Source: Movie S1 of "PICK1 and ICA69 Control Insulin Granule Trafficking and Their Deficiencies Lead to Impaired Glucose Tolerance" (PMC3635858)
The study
The authors ask what two cytosolic lipid-binding proteins, PICK1 and ICA69, do in pancreatic beta cells. They use beta-cell lines, isolated islets and knockout mice, and look at where the proteins sit in the cell and at insulin production and release.

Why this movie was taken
It is part of the basic description of where PICK1 is found, adding living cells to antibody staining of fixed cells. INS-1E cells, an insulin-secreting beta-cell line, were transfected with mCherry-PICK1 (red, overexpressed PICK1) and phogrin-GFP (green, a marker of insulin granules) and filmed 2 days later at 37°C with 5% CO2. No drug or stimulus is mentioned. The movie is one panel with both colours merged; red and green at the same place appear yellow. Images were taken every 2 s with 200 ms exposures. The file repeats many frames (about 209 distinct of 901), so file frames are not 2 s apart. No clock or scale bar is visible in the two frames supplied, and total duration is not stated.

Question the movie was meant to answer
Where is PICK1 relative to the insulin granule marker in a living cell, and how do the two signals behave over time?

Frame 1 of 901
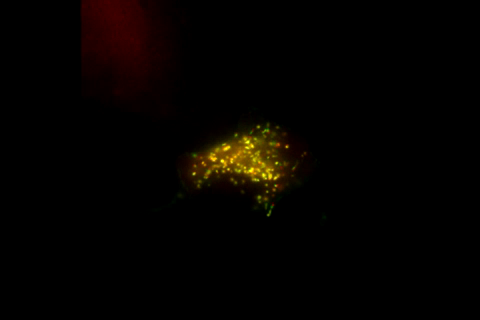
The insulin-secreting INS-1E cell stores hormone in dense-core granules, which bud from the trans-Golgi network, mature while proinsulin is processed, and travel along the cytoskeleton to fuse at the plasma membrane when calcium rises. Phogrin spans the granule membrane, so phogrin-GFP marks the granule itself. PICK1 is cytosolic: its curved BAR domain is known to bind lipid membranes, and it can pair with ICA69, so it must be recruited from the cytosol. The movie asks whether PICK1 sits on granules in a living cell and stays with them as they move.

At the start, most bright puncta carry both mCherry-PICK1 and phogrin, densely in the cell body and more sparsely toward its edges. PICK1 is therefore concentrated on or very near many granules, although light microscopy cannot prove it is on the same membrane. A faint PICK1 haze probably includes a cytosolic pool and out-of-focus puncta. Near the periphery and in a short protrusion, some spots show mainly one marker, or the two side by side. These may be distinct carriers, or granules that moved between exposures if the channels were taken sequentially. The diffuse PICK1-channel signal nearby, without resolved puncta, is probably an out-of-focus neighbour. Overexpression may exaggerate recruitment, and one frame cannot show motion.

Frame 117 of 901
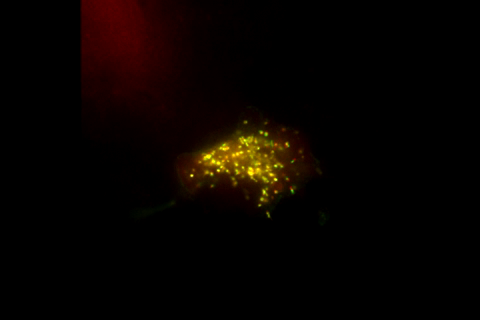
The granules are being shuffled within the cell while PICK1 stays on or near most of them. The dense population in the cell body persists with both markers largely superimposed, while the sparse peripheral puncta are rearranged. A bright double-labelled punctum near the narrow end stays almost in place, consistent with a tethered or confined granule. The short protrusion first holds short, phogrin-weighted rods at its tip, probably for about 10 s; they withdraw, the tip stands empty, and puncta then reoccupy it. The rods could be elongated carriers or granules lined up end to end. Such mixed behaviour probably reflects microtubule motors moving some granules while actin or crowding holds others; neither is labelled.

Side-by-side PICK1 and phogrin spots recur at changing peripheral sites, while the crowded interior overlaps well. This favours the earlier suggestion that fast carriers shift between sequential exposures, though separate carriers remain possible. The PICK1 haze rises and falls along with the neighbour's signal, so it does not show recruitment or release. A vanished punctum could have left focus, so secretion cannot be inferred.

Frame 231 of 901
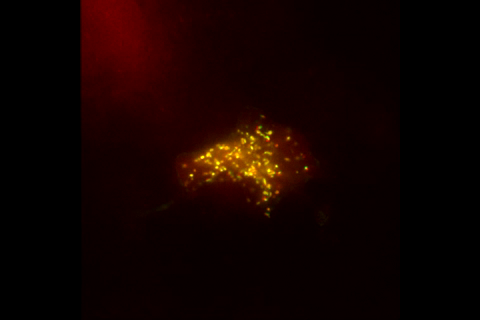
The cell pauses a granule at its broad margin and then sends it on, with PICK1 carried along throughout. A bright punctum comes to the lower broad edge as a slightly split pair, becomes compact and double-labelled, holds that site for probably about 15 s, then splits again and runs on along the margin with phogrin ahead of PICK1. Arrival, pause and departure look like motor transport interrupted by brief capture, perhaps by cortical actin. Because the label leaves sideways instead of vanishing, this pause did not end in fusion.

Other peripheral puncta are also replaced or repositioned, the interior reserve stays full, and the double-labelled punctum near the narrow end barely moves, strengthening the case that it is confined. Granules line up in the short protrusion, whose tip stays occupied, which suggests a cytoskeletal track in a narrow space.

Markers that merge on stopping and part on moving fit PICK1 riding on granules imaged sequentially, PICK1 first. Split pairs along a curved chain near the upper margin could have the same cause or be adjacent carriers. PICK1 signal also rises in cell-free background, so it does not show recruitment.

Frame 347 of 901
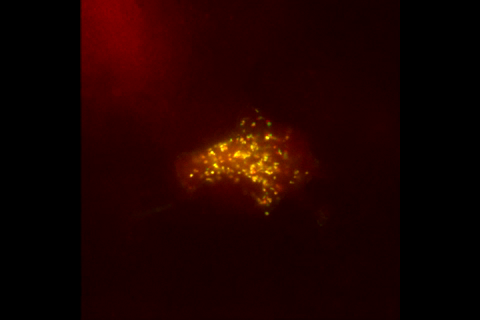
The cell turns over its peripheral granules while holding its interior pool in place, and the PICK1-phogrin association outlasts this traffic. The double-labelled punctum near the narrow end hardly shifts throughout, so it is probably tethered. By contrast, the curved chain near the upper margin breaks up, and new side-by-side pairs keep forming and dispersing there, as expected if motors carry granules between sequential exposures. In the protrusion, granules queue along its inner edge, then gather at its base, leaving one punctum isolated at the tip. The tip puncta change in number and position, which favours successive arrivals over a single retained granule, without excluding the latter.

Marker balance also differs among puncta within a single frame: the tip punctum is phogrin-weighted, others PICK1-weighted. PICK1 loading may therefore vary between granules, perhaps with maturation, but focus and motion could produce the same mix. The late overall PICK1 increase again includes cell-free background, so it is not recruitment.

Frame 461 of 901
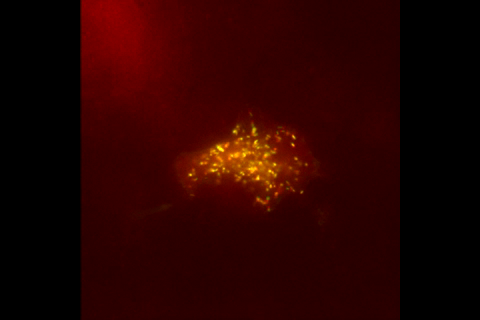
The cell moves more of its granules out into the broad periphery, and PICK1 goes with them. That region held about five phogrin puncta per image early in this interval and about ten soon afterwards, with PICK1 puncta rising equally and spots reaching its edge. Since granules elsewhere stay sharp and nearly as numerous, this is probably outward redistribution, although local focus could contribute and no stimulus is described.

At the upper margin, a punctum reaches the cell's apex and is seen there repeatedly before leaving that spot, with faint elongated spots aligned behind it. Granules probably run along a cytoskeletal track there and pause at its end. A phogrin-weighted thread lies along the narrow-side flank of this margin in at least two successive images. Holding its place that long, it is not one granule smeared by motion, so it could be a tubular carrier or a row of granules.

The protrusion tip briefly holds two puncta, then one, strengthening the case for arrivals and departures. The narrow-end punctum still barely moves while neighbours change around it, so its confinement is probably local. Split pairs remain mostly peripheral.

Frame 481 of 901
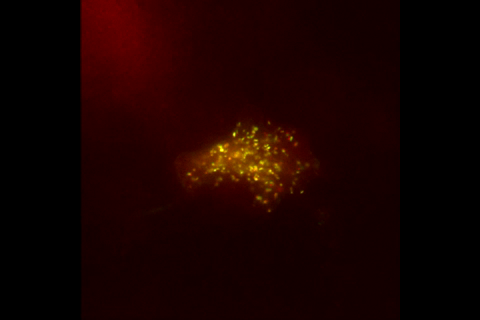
One granule runs inward from the broad periphery in a stop-and-go manner over probably about 8 s, and PICK1 travels with it. Its markers are split, then compact, then split again and compact again, and in both split images phogrin lies ahead of PICK1 in the direction of travel. A single granule imaged for PICK1 first and phogrin a fraction of a second later would look exactly like this, which strongly supports sequential exposures over separate carriers. Traffic at the margin is therefore two-way, as expected if opposing motors share the same granules. A neighbouring marginal pair also becomes split and starts to shift inward.

The apical punctum fades from its site while another appears beside it and reaches the margin, so outward delivery continues, though loss of focus is as likely as fusion. In the protrusion, the basal cluster loosens while one double-labelled punctum holds the tip, suggesting transient capture, perhaps by cortical actin. PICK1 signal drops with the surrounding background, so the more phogrin-weighted granules do not show PICK1 release.

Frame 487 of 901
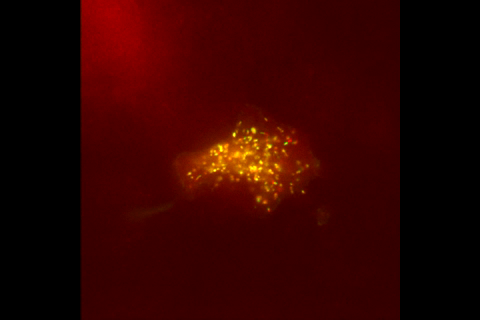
Most granules hold their positions over this single step of probably 2 s while a minority move, and PICK1 stays on or near nearly all of them. In the interior and protrusion, most puncta remain in recognisable positions, as expected of granules held by crowding, actin or a paused motor. At the apical margin, a double-labelled punctum appears slightly farther toward the apex, suggesting a short outward run if it is the same granule.

The marginal pair is now widely split, with PICK1 close to its former site and phogrin well ahead along the inward path the pair had already begun. This is best read as one granule starting a faster inward run between the PICK1 and phogrin exposures, rather than a phogrin-bearing granule passing a separate PICK1-rich structure. By contrast, the narrow-end punctum, briefly split, is compact again without leaving its site, consistent with confined jitter. The stronger PICK1 signal again includes cell-free background, so it does not show recruitment.

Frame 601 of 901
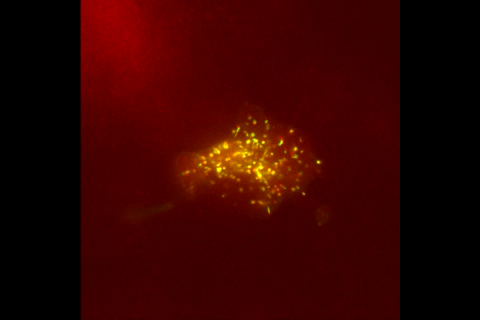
A granule appears to be delivered to the far edge of the broad periphery and captured there, with PICK1 on or beside it throughout. The marker pair is first split near the margin, phogrin on the outward side, and is then a compact, bright double-labelled punctum slightly farther out, beside a dimmer punctum already waiting at that edge. It keeps the site in every later image, probably for nearly 20 s. A moving granule imaged for PICK1 first would split this way and merge on stopping, so sequential exposures gain support. Cortical actin or docking proteins could hold it; persistent label gives no sign of fusion.

At the apex, a rod carrying both markers leaves the margin and runs inward along the broad flank over a few images, its PICK1 image trailing its phogrin image. It could be a tubular carrier or granules moving in line; motion during the exposure may lengthen it.

The protrusion tip loses its punctum for probably over 10 s, then holds an elongated, phogrin-weighted one. This gap favours successive arrivals over a single retained granule, though focus could hide one. The narrow-end punctum still shifts little, while the interior reserve stays dense and double-labelled.

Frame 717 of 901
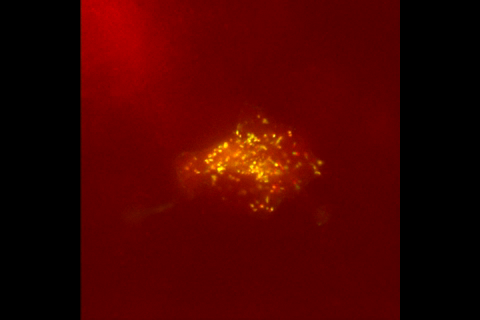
The broad periphery keeps at least one granule captured while others gather beside it, again with PICK1 on or near the phogrin label. The marginal punctum holds its site throughout, probably for about three quarters of a minute. Midway, an elongated neighbour appears slightly inward along the edge and stays, suggesting a shared capture or docking zone. The original punctum dims in both markers without disappearing, which fits defocus or added motion better than fusion.

Elsewhere on that margin, a smaller punctum that had been held since before this interval persists, then is absent; departure, focus and fusion all remain possible. The protrusion is first sparse, then holds several puncta across its end, strengthening the case for repeated delivery. The long-lived narrow-end punctum can no longer be followed after the first several seconds, so its confinement may have ended or it may have left focus.

A rod-like double-labelled structure lies along the narrow-side flank of the apex early on, and another recurs near one interior site late in the interval. Their persistence argues against simple motion smear and favours adjacent granules or an elongated carrier. The PICK1 rise again includes cell-free background, so it does not show recruitment.

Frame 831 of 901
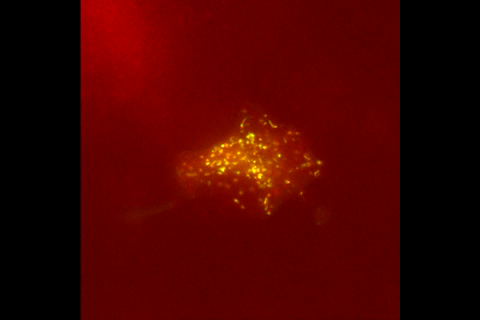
The cell keeps long-lived elongated PICK1- and phogrin-bearing carriers along its upper margin, while its captured granules stay put. Rods like these appeared earlier, but the one on the broad side of the apex now stands clear of other granules. A carrier there is present in nearly every image for probably over half a minute, and its outline changes from a rod to a hook, a shallow U and a curved rod. One identity cannot be proved, but bending with both markers along its length suggests a flexible tubule or closely aligned granules, and rules out motion smear as the whole explanation. A second rod lies on the narrow flank. PICK1's BAR domain might help bend such membrane, and overexpression could exaggerate this.

The broad-edge punctum and its elongated neighbour keep their sites, probably nearly two minutes after capture for the former. Lower on that edge, a split pair gives way to a compact punctum that stays nearby, another apparent move-then-stop. The protrusion ends with puncta lined toward its tip, consistent with continued delivery.

Nearby, a phogrin-poor PICK1 patch persists before blurring and fading. Because it barely moves, sequential exposure cannot easily explain it; some PICK1 probably sits off granules.

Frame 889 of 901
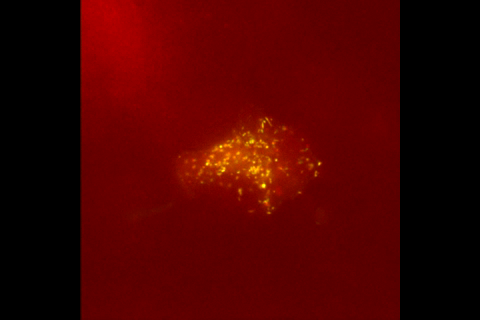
The cell keeps its elongated carriers for longer than a brief motion artefact would allow. The paired rods at the apex change orientation between images and finish side by side, both carrying PICK1 and phogrin. The narrow-flank rod seems to move across the apex toward its partner, though its identity is uncertain. Recurrence over probably more than 20 s further favours flexible tubules or granules travelling end to end along a track. PICK1 is on or beside them, but its role in shaping them remains a guess.

At the protrusion's base, a double-labelled punctum holds its site and becomes brighter and rounder, probably a held granule or tight cluster coming into focus. Granules beyond it form a line toward the persistently occupied tip, while the broad-edge punctum stays captured.

The phogrin-poor PICK1 patch remains faintly visible, so its earlier fading was not a loss, which strengthens the case for some PICK1 off granules. The mid-interval PICK1 rise again includes background.

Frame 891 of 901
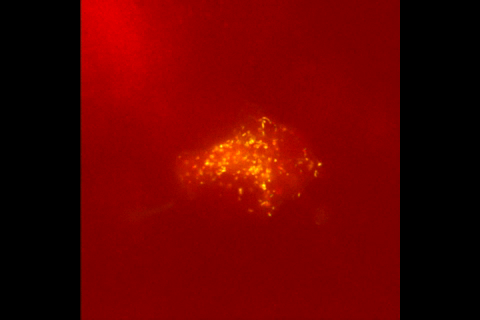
Over what is probably a single 2 s step, most granules hold still while the elongated carriers at the apex rearrange. The two rods, side by side before, now appear to meet at their outer ends in a hooked arch, with PICK1 and phogrin largely superimposed. This modestly favours a flexible tubule, perhaps one bent carrier rather than two, although a curved row of granules or two touching carriers would look the same. PICK1's BAR domain could suit such curved membrane, but the movie does not test that.

At the protrusion's base, the bright, round punctum becomes dimmer and elongated, with a second spot just beyond it, which favours the tight-cluster reading over a single granule. The tip punctum lies slightly farther out, consistent with a short outward step. The broad-edge punctum and the puncta now near the narrow end keep their sites, as confined granules should; the latter cannot be linked to the one followed there earlier. The PICK1 rise again includes cell-free background and the neighbour, so it is not recruitment.

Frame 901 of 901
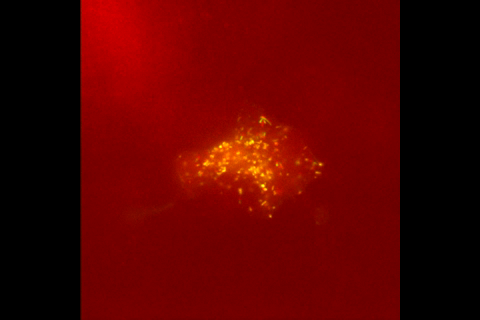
The cell ends the movie still moving carriers at its apex while its held granules stay in place, and PICK1 remains on or near most phogrin-bearing structures. The apical arch opens into an outer rod and an inner one, then into a fan of streaks converging near the margin, so the earlier suggestion of one bent carrier now looks less likely than two or more flexible or closely aligned carriers. PICK1 ends up on the inner side of this fan, with phogrin farther out, as expected if the inner carrier moved outward between sequential exposures with PICK1 imaged first.

Near the broad edge, the captured punctum keeps its site, but its elongated neighbour turns and a phogrin-weighted spot appears just inward, so that zone still exchanges granules. The puncta now near the narrow end and the protrusion tip barely move. The phogrin-poor PICK1 patch persists, supporting a minor off-granule pool. PICK1 haze falls with cell-free background, so it does not indicate release.

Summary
Insulin granules bud from the trans-Golgi network, mature, and move along the cytoskeleton toward the plasma membrane. Phogrin spans their membrane, while PICK1 must be recruited from the cytosol. The file holds about 180 distinct images; at 2 s each, the movie lasts about 6 min. Throughout, the INS-1E cell keeps a dense, mostly double-labelled interior pool while exchanging granules at its margins in both directions. At about 2.5 min the number of puncta in the broad periphery doubles, and it stays high. One granule pauses at the broad edge early and moves on after about 15 s; another is apparently captured there at about 3.7 min and stays to the end. Puncta leave and reoccupy the protrusion tip, suggesting repeated delivery. A narrow-end punctum stays within a small area until about 4.1 min, then cannot be followed. Elongated carriers occur from the start and are clearest at the apex in the last minute. Motors, tracks and tethers are inferred. No fusion is demonstrated. The rising PICK1 haze follows the neighbour's signal and, once measurable, the cell-free background, so it shows no recruitment.

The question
The movie largely answers it for this overexpressing cell. PICK1 is on or very near most phogrin-bearing granules from start to finish: in each stretch of the movie 82 to 87% of PICK1 puncta lie beside a phogrin punctum, against 9 to 14% when positions are shifted. It also moves with them. Among isolated moving puncta, phogrin lies ahead of PICK1 along the path, more so the faster they go, as expected if PICK1 is imaged first and phogrin about half a second later on the same granule. Most split pairs are therefore probably single granules in motion, and they show that spectral bleed-through does not create all the overlap. The association is incomplete: some puncta favour one marker. Light microscopy cannot place PICK1 on the granule membrane. Overexpression may exaggerate the overlap: where tagged PICK1 replaced the endogenous protein in INS-1E cells, about 10% of insulin granules carried it at steady state (PMC8884907). Phogrin fusions can enlarge granules and make them more mobile (PMC6393586), and one cell is shown. PICK1's function, recruitment and release are not tested.

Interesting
1. A phogrin-poor PICK1 patch stays near the protrusion's base throughout, though passing granules often obscure it early on. It could be an immature or endosomal compartment, or lysosomes, where red fluorescent proteins can outlast GFP (PMC9385206). I am fairly sure it is largely off mature granules. Endogenous tagging with Golgi, endosome and lysosome markers would identify it.

2. Rods carrying both markers recur (frames 11, 367, 591, 637), and one on the broad side of the apex bends and persists for over half a minute (frames 747 to 837). They may be tubular carriers or aligned granules. PICK1's part is open: purified PICK1 cut liposomes into small vesicles instead of drawing tubules (PMC8884907). I am fairly sure they are not just motion smear, but unsure of their structure. Correlative electron microscopy and a BAR-domain mutant would test this.

3. The edge granule is held for about 2.3 min without losing its markers, whereas the early one paused and left, suggesting docking or cortical actin capture of variable length. I am fairly sure it is held, and unsure how. TIRF with a pH-sensitive cargo, glucose stimulation and actin disruption, with and without PICK1, would distinguish these.

